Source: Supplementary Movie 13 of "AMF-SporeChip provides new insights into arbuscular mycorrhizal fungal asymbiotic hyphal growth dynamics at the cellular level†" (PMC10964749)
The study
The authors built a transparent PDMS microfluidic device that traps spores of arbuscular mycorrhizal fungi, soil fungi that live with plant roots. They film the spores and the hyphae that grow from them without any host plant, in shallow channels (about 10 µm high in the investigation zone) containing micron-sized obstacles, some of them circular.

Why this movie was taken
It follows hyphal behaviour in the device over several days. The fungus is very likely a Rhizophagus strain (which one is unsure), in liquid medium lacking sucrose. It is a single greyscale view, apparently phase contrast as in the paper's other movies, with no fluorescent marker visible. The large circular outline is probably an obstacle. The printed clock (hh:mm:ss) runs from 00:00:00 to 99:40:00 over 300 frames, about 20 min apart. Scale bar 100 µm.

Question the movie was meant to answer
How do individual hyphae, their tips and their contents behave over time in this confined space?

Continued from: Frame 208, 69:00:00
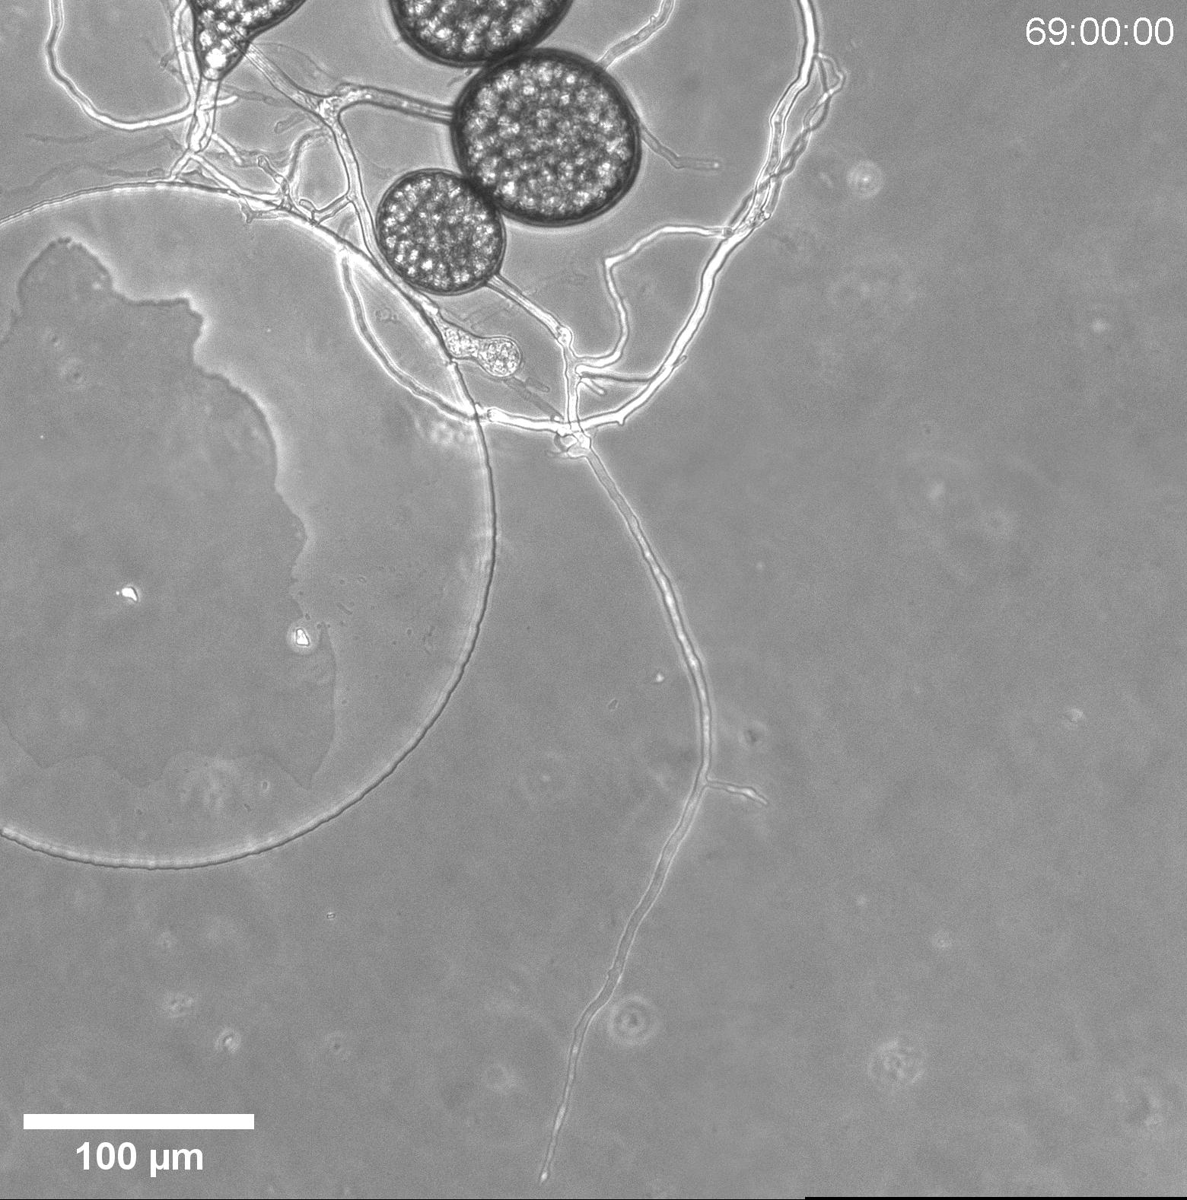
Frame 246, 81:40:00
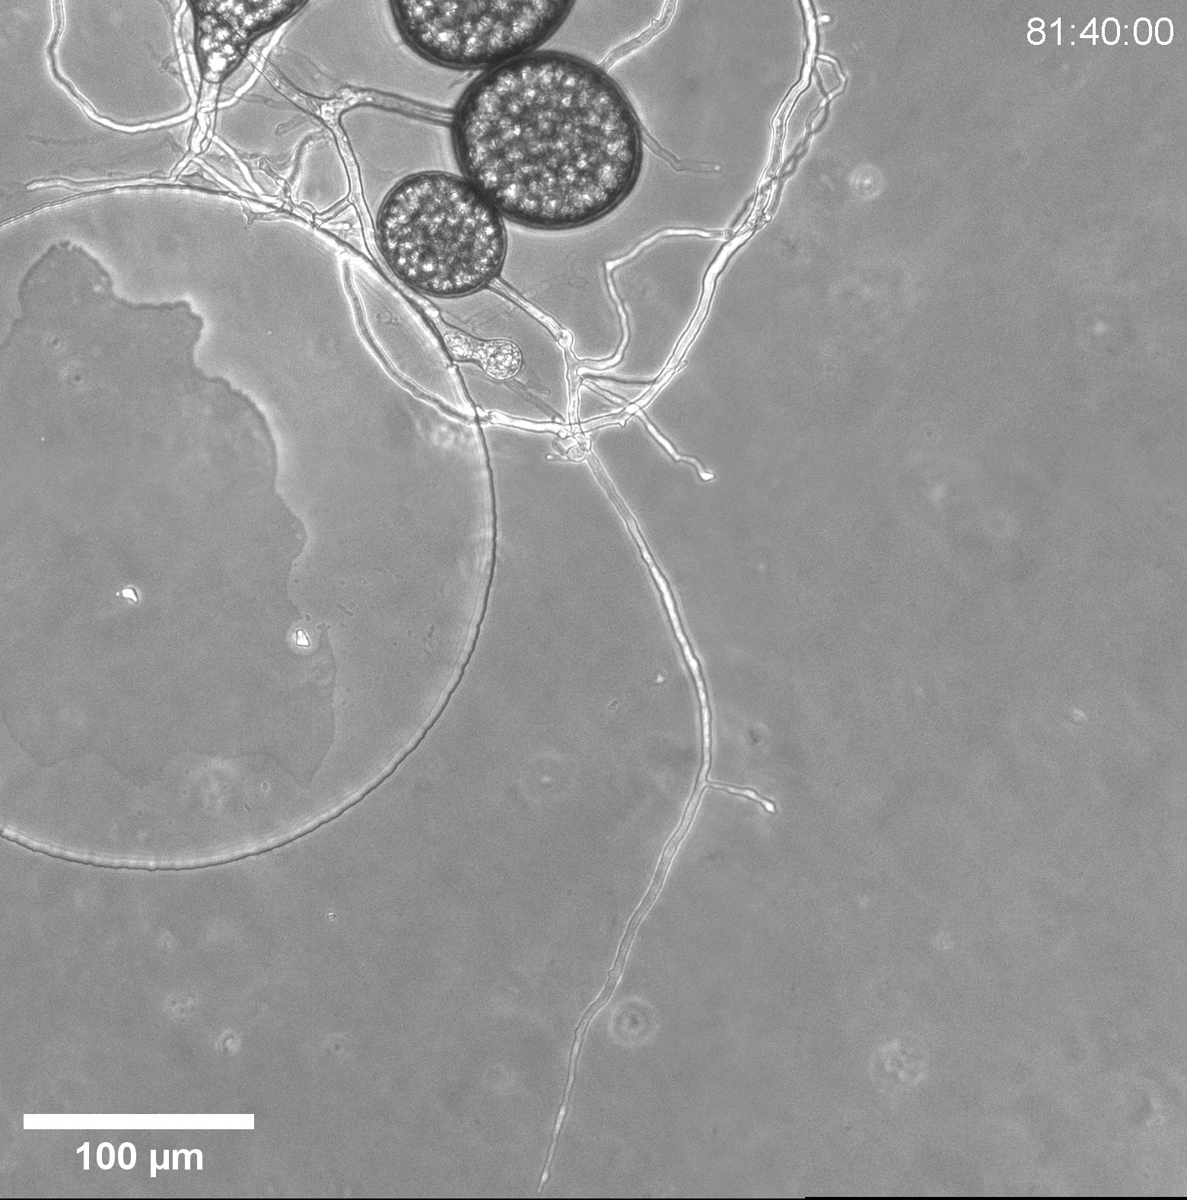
Both spores' systems now invest in new side branches. On the first spore's side, the short branch near the stalk gains little until about 73:20, then elongates and crosses the thicker hypha by 76:20. It slows to about 0.1 µm per minute and is roughly 65–70 µm long by 81:40, its tip rounded and bent. As it crosses, the thicker hypha beside the crossing turns pale, losing about a quarter of its contrast; fusion is not visible, but withdrawal of its cytoplasm is likely. A stubby outgrowth also appears on the thicker hypha near the coiled strands.

The older distal tube is not simply abandoned: its middle stretch brightens abruptly by 73:00, then fades partly, the outer side branch gains about 3–4 µm and a bright, blunt tip, and the apex may creep a few micrometres. Cytoplasm has probably flowed outward again, so my reading that it was reserved for proximal branches was too strong.

On the second spore's side, one tip grows roughly 40 µm up beside the spore. Another runs along the obstacle's rim from 71:20 to 74:00 at about 0.35 µm per minute, then its filled end draws back 8–9 µm by 75:40, leaving a faint casing. A third slips beneath the smaller spore by about 81:00. Both fully visible spores remain full.

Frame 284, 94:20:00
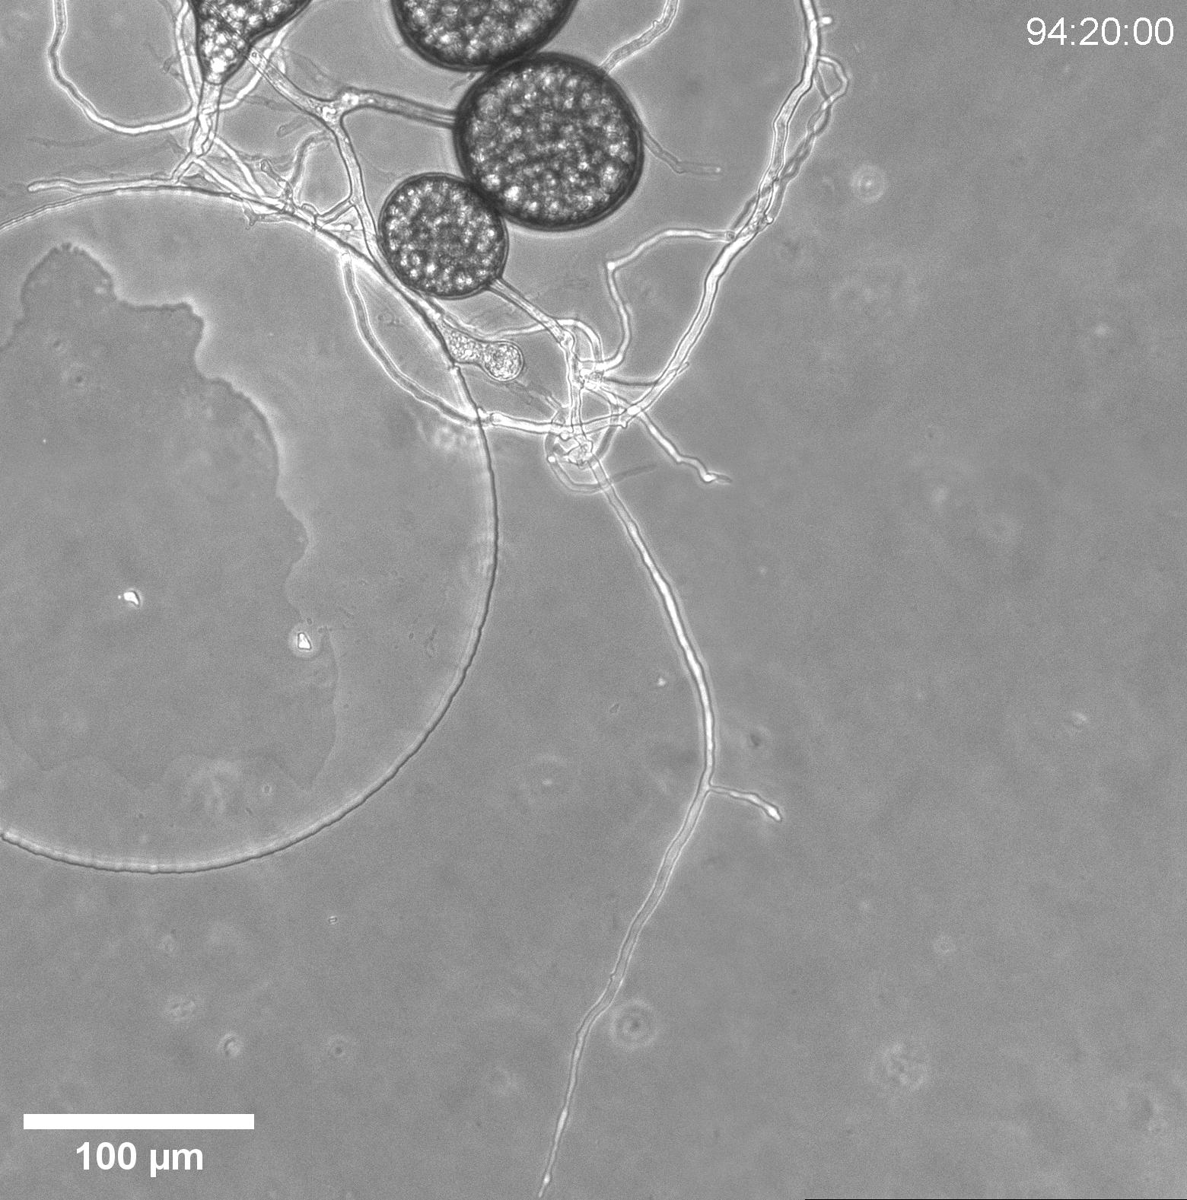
A hypha from the rim side invades the first germ tube's base. It appears beside the granular swelling by 83:00, advances at about 0.5–0.6 µm per minute, crosses the old stalk by 84:40 and bends down onto the base of the spore-facing branch by 85:40. It is probably the second spore's hypha that slipped beneath the smaller spore, though an unseen source at the rim is possible. Its turn toward the germ tube suggests attraction between neighbouring hyphae, and a knot of short branches forms where they meet from about 86:20. This could be fusion or mutual branching; no transfer of contents is resolved. By 90:00 another loop curls around the basal knobs and crosses under or over the germ tube, then gains only about 10 µm by 94:20, its end losing contrast as if growing to another depth.

The branch beyond the thicker hypha produces a thin extension of about 8–10 µm from its rounded tip, so that swelling was a slow phase in which expansion lost focus, then regained it. The distal tube's middle stretch fades slightly until about 91:00, then brightens, while the outer side branch gains only 1–3 µm, so this ebb and return of cytoplasm has not restored fast tip growth.

Both spores remain full, and the second spore's hyphae near its stalk change little.

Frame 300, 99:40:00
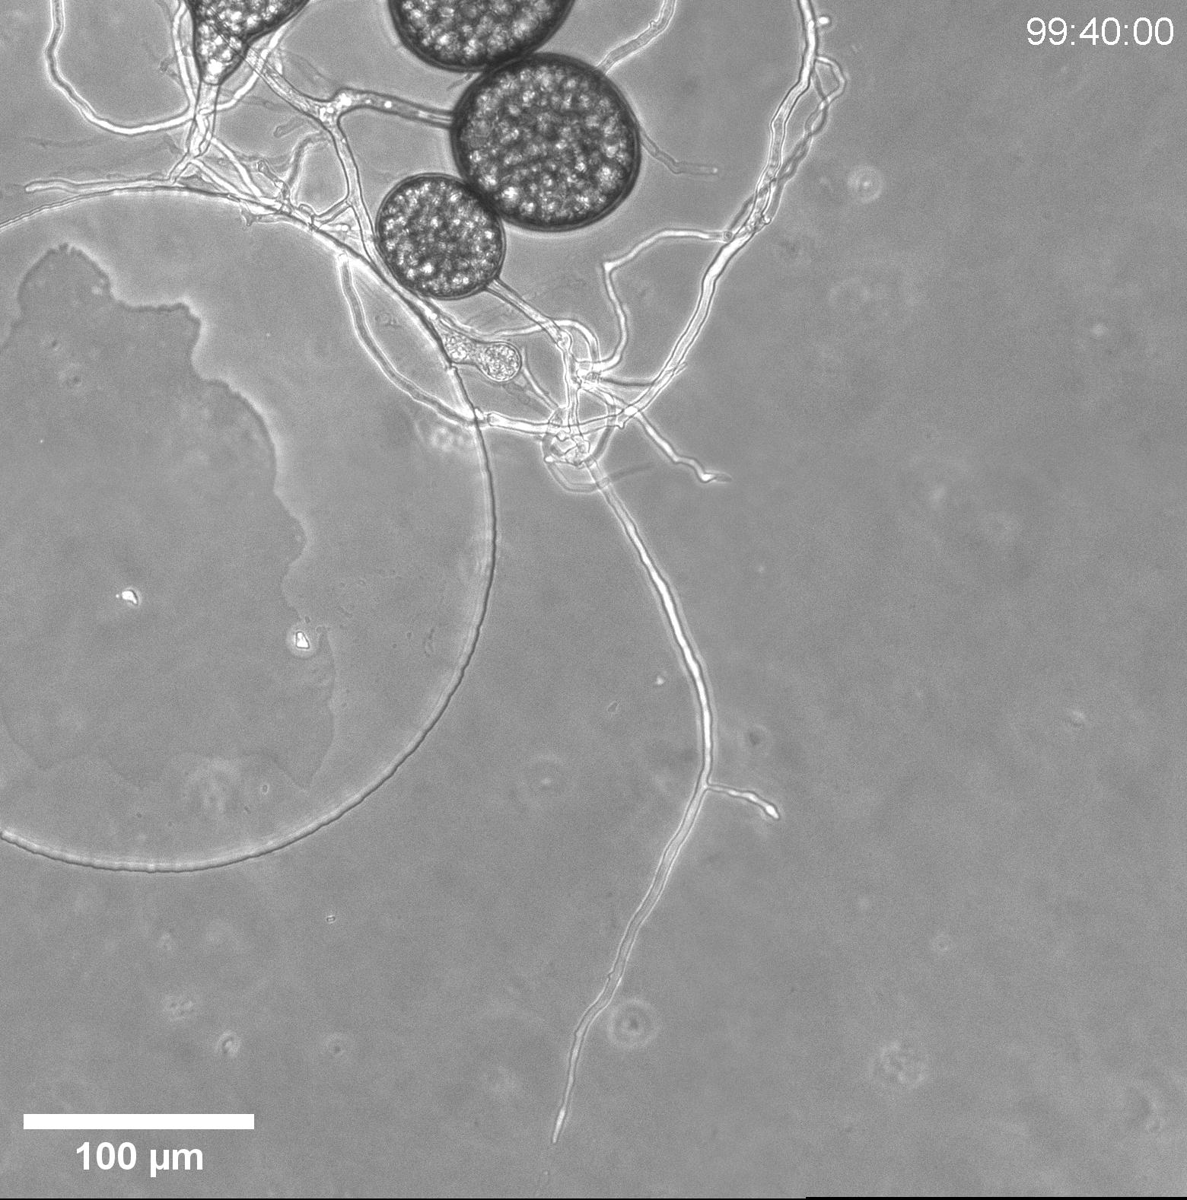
The first spore's system withdraws living contents from its farthest end while growing anew near its base. By 97:00 the germ tube's bright, filled end lies about 20 µm back from where it stood at 96:00, and only a very faint outline with a small bright remnant continues beyond it. A wall cannot shorten this way, so cytoplasm has retracted and left an empty casing, probably for good over the time seen. In other work, these fungi seal such emptied ends with cross-walls, though none is resolved here. The new end then stays put, so the distal refilling I described earlier did not revive the apex.

From about 97:00 a thin hypha runs from the basal crossing toward the granular swelling, lengthening roughly 20 µm between 97:40 and 99:40 to reach its side. It follows the old hypha's pale course, so growth along or inside that remnant is possible. The basal knobs become more crowded.

The outer side branch gains nothing measurable. The spores remain full after nearly 100 h, so local redistribution fits better than exhausted reserves.

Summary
These spores are self-provisioned cells that regrow through their old stalks, and each hypha elongates by building wall at its tip. The smaller spore budded from its stalk by about 05:40 and bore a pointed tip by 11:20. Its tube reached about 160 µm by 21:00 and 380 µm by 32:40, peaking near 0.8 µm per minute. The apex stalled at about 26:00, crept on later, and growth moved into side branches. A thicker hypha from out of view passed inside the obstacle's outline and met its rim near 35:40, bending itself and the germ tube; a side branch then withdrew its cytoplasm and later refilled. From about 37:00 to 38:20 the tracked tips paused, with the thicker hypha's tip hidden; later growth came in bursts from selected branches. A second spore filled its stalk from 47:40, broke through a cross-wall by 53:40 and emerged at 56:20 with several tips. By 85:40 a hypha from the rim side reached the first tube's base, where hyphae then crowded, and by 97:00 its distal cytoplasm had withdrawn about 20 µm. Both fully visible spores stayed packed, so growth used little visible reserve. Redirected vesicles and cytoplasm probably explain the shifting growth.

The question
The movie answers this partly. It answers clearly for tips: they run, bend, stall, cross other hyphae and restart from side branches (21:00, 37:00, 51:00, 99:40). Neighbouring tips can differ in activity at the same time (64:40), so growth is controlled locally, at least in part. Confinement acts mechanically where the thicker hypha meets the rim (35:20 to 37:00), although fluid movement could have contributed.

It answers in part for contents. Cytoplasm visibly withdraws and leaves an empty casing (35:40 to 36:40, 75:00 to 75:40, 96:00 to 97:00), can refill one (39:40 to 42:20), and crosses a cross-wall before germination (47:40 to 56:20). But 20-minute intervals cannot resolve streaming, and without labels nuclei, lipid and fusion remain unidentified. There is no unconfined control.

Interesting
1. The granular swelling's contents rearrange between almost every pair of frames and draw apart or spread again inside a fixed flask-shaped wall (01:00, 38:20, 69:00). This could be mobile protoplasm in old mycelium or a separate soft-bodied cell living inside it. I am confident of the movement, but not of the identity. Faster imaging with wall, membrane and nuclear stains would distinguish them.

2. Two hyphae leave the contact between the spore-facing branch and the thicker hypha, twist around each other and both touch the thicker hypha again by 69:00. Contact guidance or attraction before fusion could explain this. The association is clear; the mechanism and the strands' origin are uncertain. Three-dimensional imaging, and a dye loaded into one hypha, would test winding and transfer of contents.

3. The first tube's base becomes a knot, joined by a hypha probably from the second spore, while its far end empties, although its own spore stays full. The fungus may be withdrawing from unproductive territory into a shared network. I am confident of the pattern, moderately of redistribution, and unsure of its purpose. Lipid and nuclear tracking, with root exudate or strigolactone supplied near the apex, could test whether a host cue prevents retraction.

